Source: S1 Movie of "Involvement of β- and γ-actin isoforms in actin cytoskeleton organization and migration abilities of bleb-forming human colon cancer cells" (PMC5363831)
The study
The authors study the two non-muscle actin isoforms, β and γ, in colon cancer cell lines that are rounded and form blebs (rounded membrane protrusions), using isoform-specific antibodies and fluorescently tagged actins, and test what raising either isoform does to the actin cytoskeleton, migration and invasion.

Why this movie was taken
It is the live-imaging part for β-actin; a companion movie shows γ-actin. A human LS174T colon adenocarcinoma cell was transfected with a plasmid for AcGFP-β-actin (green fluorescent protein fused to the N-terminus of β-actin). The single grey channel shows this tagged actin; brighter means more of it. There is no membrane marker. Fluorescence microscope, 100x oil objective, 37°C, 5% CO2. Images were taken every 20 s. The caption says the movie covers 2 min 20 s, which does not fit the file's 50 frames at that interval, so the total time is unsure; no clock is visible in the frames supplied. Scale bar 5 µm.

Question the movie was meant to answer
Where is tagged β-actin in the living cell, and how does its distribution relate to any changes at the cell surface over time?

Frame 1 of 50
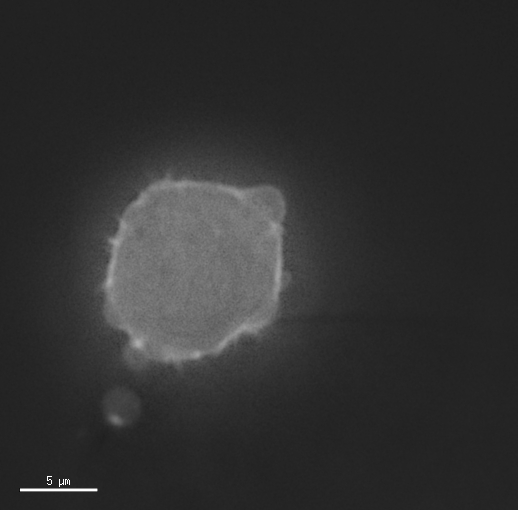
The LS174T cell is rounded, about 12 µm across, and its surface is held by an actin cortex, a thin contractile meshwork under the plasma membrane. In blebbing cells generally, myosin II tension on this cortex raises internal pressure. Where the membrane detaches or the cortex breaks, cytoplasm pushes out a bleb; actin then reassembles under the bare membrane and myosin pulls it back. The movie asks where tagged β-actin sits during such surface changes. The tag reports total β-actin, both monomer and filament, so only local enrichment hints at filaments.

At this moment β-actin is concentrated in a nearly continuous cortical rim, over an even cytoplasmic signal that is probably largely unpolymerised actin plus some out-of-focus light. A bleb about 2.5 µm wide bulges from one corner. The bright cortex stops at its two shoulders, and its contents match the cytoplasm while its edge is only weakly enriched, so its cortex is sparse: it may be newly expanded or just starting to rebuild, which one frame cannot settle. Fainter bulges sit along the adjoining side and at the opposite lower corner, beside a bright actin focus. Short β-actin-containing spikes, perhaps microvilli or retraction fibres, stud the rim. A separate round body below has a β-actin cap on its far side; it could be a shed bleb or one attached out of focus.

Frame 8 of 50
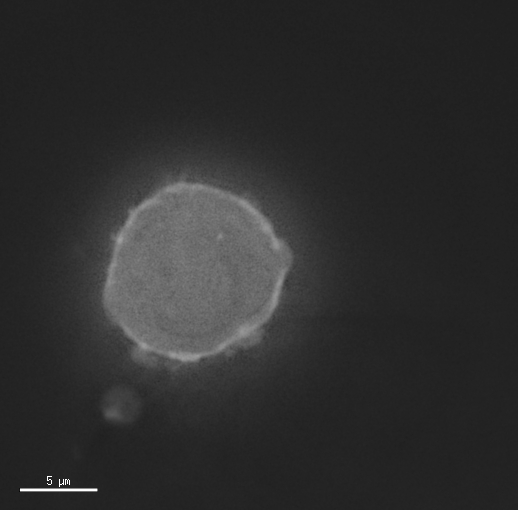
The cell pulls in its corner bleb while membrane bulges out next to it, so cortical repair and local failure run side by side. The bleb has lost about half its height by frame 3, just as β-actin at its edge rises above the cytoplasmic level, and it is nearly flush by frame 4; by frame 5 a continuous β-actin rim spans its former site. That fits filament assembly under the bare membrane together with contraction, probably by myosin II, which is not imaged. The open question from frame 1 is answered: the bleb was about to retract. At the nominal 20 s interval this took roughly 60–80 s, within the 1–2 min usual for bleb retraction (PMC4632591).

From frame 3, membrane lifts outside the bright β-actin focus at the old bleb's lower shoulder, and by frame 5 a shallow bulge with a weak β-actin edge stands there, persisting to frame 8. The shoulder may be a weak attachment site that gave way, or the bleb may have travelled sideways. A small bulge on the opposite upper side also comes and goes, leaving the cell rounder. The separate body stays put, its cap now dimmer and more diffuse.

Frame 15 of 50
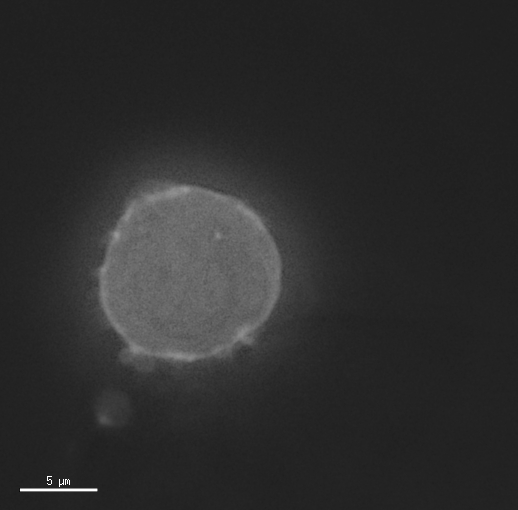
The cell finishes repairing the second failure site and becomes almost round. The bulge beside the old bleb flattens between frames 8 and 10, and by frame 11 a continuous β-actin rim crosses its site. This repeats the earlier sequence: actin rebuilds under weakly covered membrane as the membrane is drawn in, probably by myosin II. A weakly rimmed shallow bulge on the opposite lower flank follows the same course, gaining a clearer rim by frames 13–15. Retraction thus ends in cortical β-actin recovery at separate places.

Failure has not stopped. By frames 14–15 a faint bulge lies outside the rim on the upper flank away from the old bleb. Much of the rim beneath it is still bright, suggesting that membrane is detaching from the cortex, but one end is already dimming, so local cortex loss may be starting too; an out-of-focus bleb could look similar. Underneath the cell, the small protrusion at one lower corner becomes two-lobed, while the other shrinks toward a β-actin-rich spike. The separate body moves about 0.6 µm, but the cell's centre moves the same way by more than half of that, so whether the body is attached stays open.

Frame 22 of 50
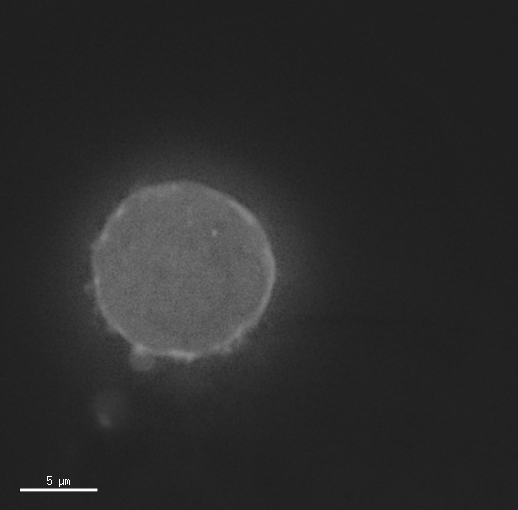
The cell runs a whole bleb cycle on the upper flank, in which the membrane lifts off part of the cortex and later settles back onto it. By frames 16–17 the bulge stands about 1 µm above its starting line; under one half a β-actin band persists, while beneath the other half the band has faded to the cytoplasmic level, opening a gap through which cytoplasm could enter. By frames 19–20 the membrane over the retained band has come down to meet it, and the band then dims through frame 22. Across the gap the surface flattens with only a modest, patchy rim, so retraction there needs no bright actin build-up. A shift in focus could mimic part of this.

The opposite flank bulges by about 0.7 µm around frames 15–19. Its rim thins before most of the swelling and recovers by frames 20–21 as the bulge sinks, as expected if local cortex thinning lets pressure push the surface out. Underneath, the two lobes give way to one round bleb that persists through frame 22, with β-actin concentrated at its neck rather than around its edge; sparse cortex there may explain why it does not retract.

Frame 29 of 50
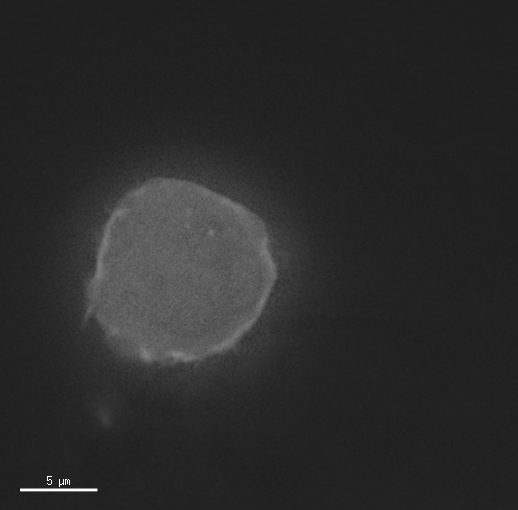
The cell loses its round shape as its cortex becomes uneven, with strongly β-actin-lined flanks flattening while weakly lined regions between them bulge. The upper flank of the last bleb straightens from about frame 25 and the opposite flank from frame 27. By frames 28–29, shallow bulges with faint rims stand at the corner beside the original bleb site and at the lower corner diagonally opposite. Contraction of the denser cortex, probably by myosin II, may be pushing cytoplasm toward weaker areas. The rim bends inward at the bulge shoulders, so β-actin again marks the edges of a bulge more than its front.

The round bleb underneath shrinks from frame 23 and is gone by 25, leaving a β-actin focus at its neck. It probably retracted, although it could have left focus, so my suggestion that sparse cortex kept it from retracting now looks weak. Nearby, a β-actin-containing spike lengthens to roughly 1.5 µm, perhaps a filopodium or retraction fibre. The separate body fades to a streak, probably by drifting out of focus.

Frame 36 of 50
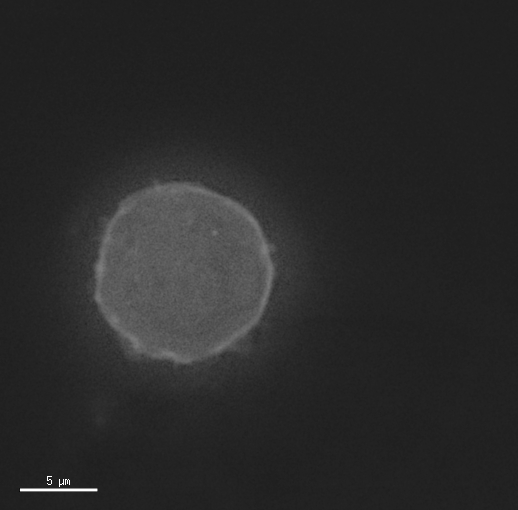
The cell expands and then retracts the bulge at its lower corner, and evens out its cortex as it does so. From frame 29 to frames 32–33 the weakly lined corner swells into a faintly rimmed bleb, roughly 3–4 µm across at its base, between a β-actin-rich flank and a folded bright focus. This supports the idea that pressure is released where the cortex is weakest. The bleb shrinks in frame 34 and is nearly flush by 35. A bright β-actin band then closes the site along the line of the bleb's base, joining the focus to the flank; the bleb's own front never gains a clear rim. So the cortex was probably rebuilt or pulled together across the base as the bleb collapsed, although a bleb slipping out of focus would look similar. Retraction takes fewer frames than expansion, the reverse of the usual quick expansion and slower retraction (PMC4632591).

At the opposite upper corner the other bulge swells slightly more until frame 32, then sinks as its rim returns in frames 33–36. With both weak sites lined, tension is probably more evenly shared, and the cell is almost round again. The spike beside the lower bleb is gone by frame 34, having retracted or left focus. Faint material outside the lower flank could be a new bulge or out-of-focus membrane.

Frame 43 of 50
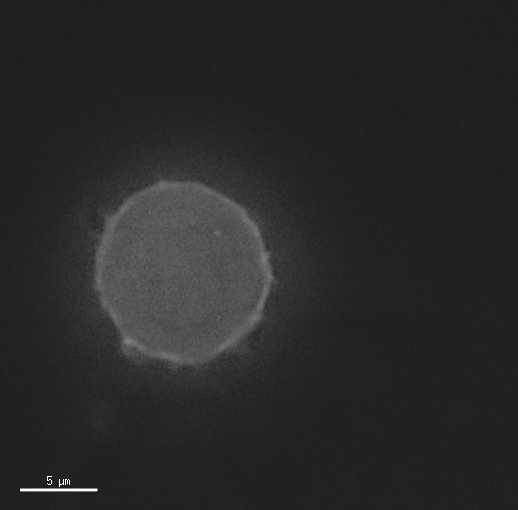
The cell enters a quieter phase: its β-actin cortex stays continuous and no large bleb forms. It keeps its diameter and nearly round outline through frame 43, and both former weak sites remain lined. This supports the idea that an evenly covered cortex can bear the pressure, although reduced myosin II tension would also quiet the surface, and tension is not measured here. The rim is faintly angular, with short β-actin-containing spikes at several corners, so the cortex is probably not uniform in density or membrane attachment.

One site remains active. At the lower corner near the earlier folded focus, β-actin gathers into a compact spot that is clearest in frames 41–43, and the adjoining flank dips slightly inward. A faint bulge about 1 µm wide lies outside the spot, again with more β-actin at its base than at its front. The faint material outside the other lower flank fades by frames 42–43 without swelling, so it was probably a small retracting bulge or membrane leaving focus.

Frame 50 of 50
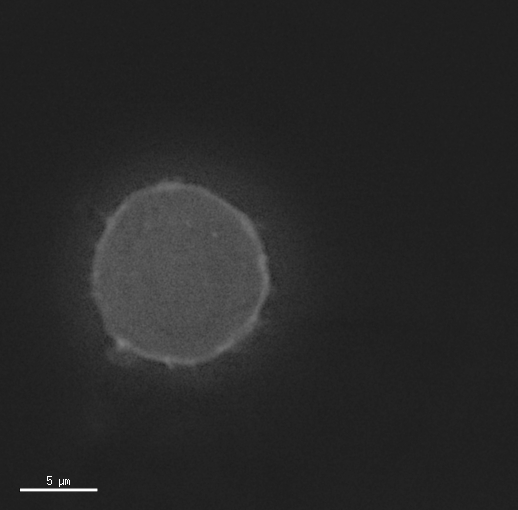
The cell stays in its quiet phase to the end: no large bleb forms and its average diameter barely changes, although it is briefly slightly elongated around frames 45–47. Small failures continue on the underside. At the lower corner the bulge outside the compact β-actin spot broadens slightly, to roughly 1.5–2 µm by frames 47–48, and is still there, faintly, at frame 50. β-actin stays denser at its base than along its edge, so membrane has probably lifted from a retained cortex that still limits its expansion; a bleb largely out of focus could look the same. Next to it, the lowest part of the surface bulges by about 0.4 µm in frames 44–47 while its β-actin rim thins to the cytoplasmic level, then flattens with its rim restored by frame 50, a small, completed repair. The flank on the corner's other side loses its inward dip by frames 49–50 as its rim thins, so tension there has probably eased. Short β-actin-containing spikes persist around the rim.

Across the movie, β-actin lines the stable surface, is sparse at the front of blebs and usually returns during retraction. That fits cortical repair, but without membrane or myosin markers, the movie cannot show that β-actin causes retraction or distinguish its role from that of γ-actin.

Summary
The rounded LS174T cell, about 12 µm across, is held by a β-actin-rich cortex that probably contains pressure generated by myosin II, which is not imaged. Where the cortex is sparse or membrane lifts off it, a bleb swells; a β-actin rim usually returns as the bleb retracts. The corner bleb of frame 1 was nearly flush by frame 4 and rimmed by frame 5 (nominally 60–80 s). A neighbouring bulge then formed and was drawn in by frame 11 (3 min 20 s), and an upper-flank bleb grew and flattened over frames 14–22 (about 4–7 min). Around frames 25–29 (8–9 min), densely lined flanks flattened while weakly lined corners bulged. The lower-corner bleb retracted by frames 35–36 (about 11 min 30 s). The cell then stayed nearly round to frame 50 (16 min 20 s), with only small bulges underneath. If the caption's duration is right, all these times are about seven times shorter. Bleb timing cannot settle this: other blebs expand in 10–30 s and retract in 1–2 min (PMC4632591), so the first retraction fits the 20 s interval, but the slow expansions fit the shorter one better.

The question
Partly answered. Tagged β-actin forms a cortical rim over a diffuse cytoplasmic pool, with additional signal in short spikes and foci at bleb necks and shoulders. Its distribution follows the surface: weak at the front of blebs (frames 1, 17, 29–33) and usually restored as they retract (frames 3–5, 9–11, 34–36). At two sites the rim was already thinning before most of the swelling (the flank bulging in frames 15–19 and the upper corner in frames 27–32). Restoration takes more than one form: the first bleb was lined as it shrank, the lower-corner bleb was closed off by a band along its base, and half of the upper-flank bleb flattened with only a modest, patchy rim. The location is clear, but the cause is not. Without membrane, myosin or filament markers, one cell cannot show whether β-actin assembly drives retraction or merely accompanies it, or how it differs from γ-actin.

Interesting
1. The lower corner fails repeatedly: bulges and β-actin foci appear there in frames 1, 15, 29–33 and 41–50. It may be a persistent site of weak membrane attachment. Recurrence is clear, but whether it is the same patch is uncertain. Image ezrin and a membrane marker in 3D, then strengthen attachment with active ezrin.

2. The upper-flank bleb swelled over a cortex that was lost beneath one half and kept beneath the other (frames 16–17), and the membrane then settled back onto the kept half (frames 19–20). Detachment and local cortex loss may therefore combine in one bleb, and a retained cortex may serve for re-attachment. In other blebbing cells the old cortex is completely degraded as a new one forms under the membrane (PMC12699424). I am moderately sure; focus could mislead. Fast confocal imaging with a membrane dye, plus photobleaching of the retained band, would test this.

3. Blebbing quietens after frame 36 as the signal fades steadily, by about 40% over the movie, probably by bleaching; the rim also becomes more even. The companion γ-actin cell blebs more vigorously, yet it too fades (by more than half) and loses its large blebs in its last few frames. A shared effect of light or time is therefore worth suspecting, though cortical repair, falling myosin activity or chance remain possible with one cell each. Vary the light dose, image myosin light chain, and follow unexposed neighbours.

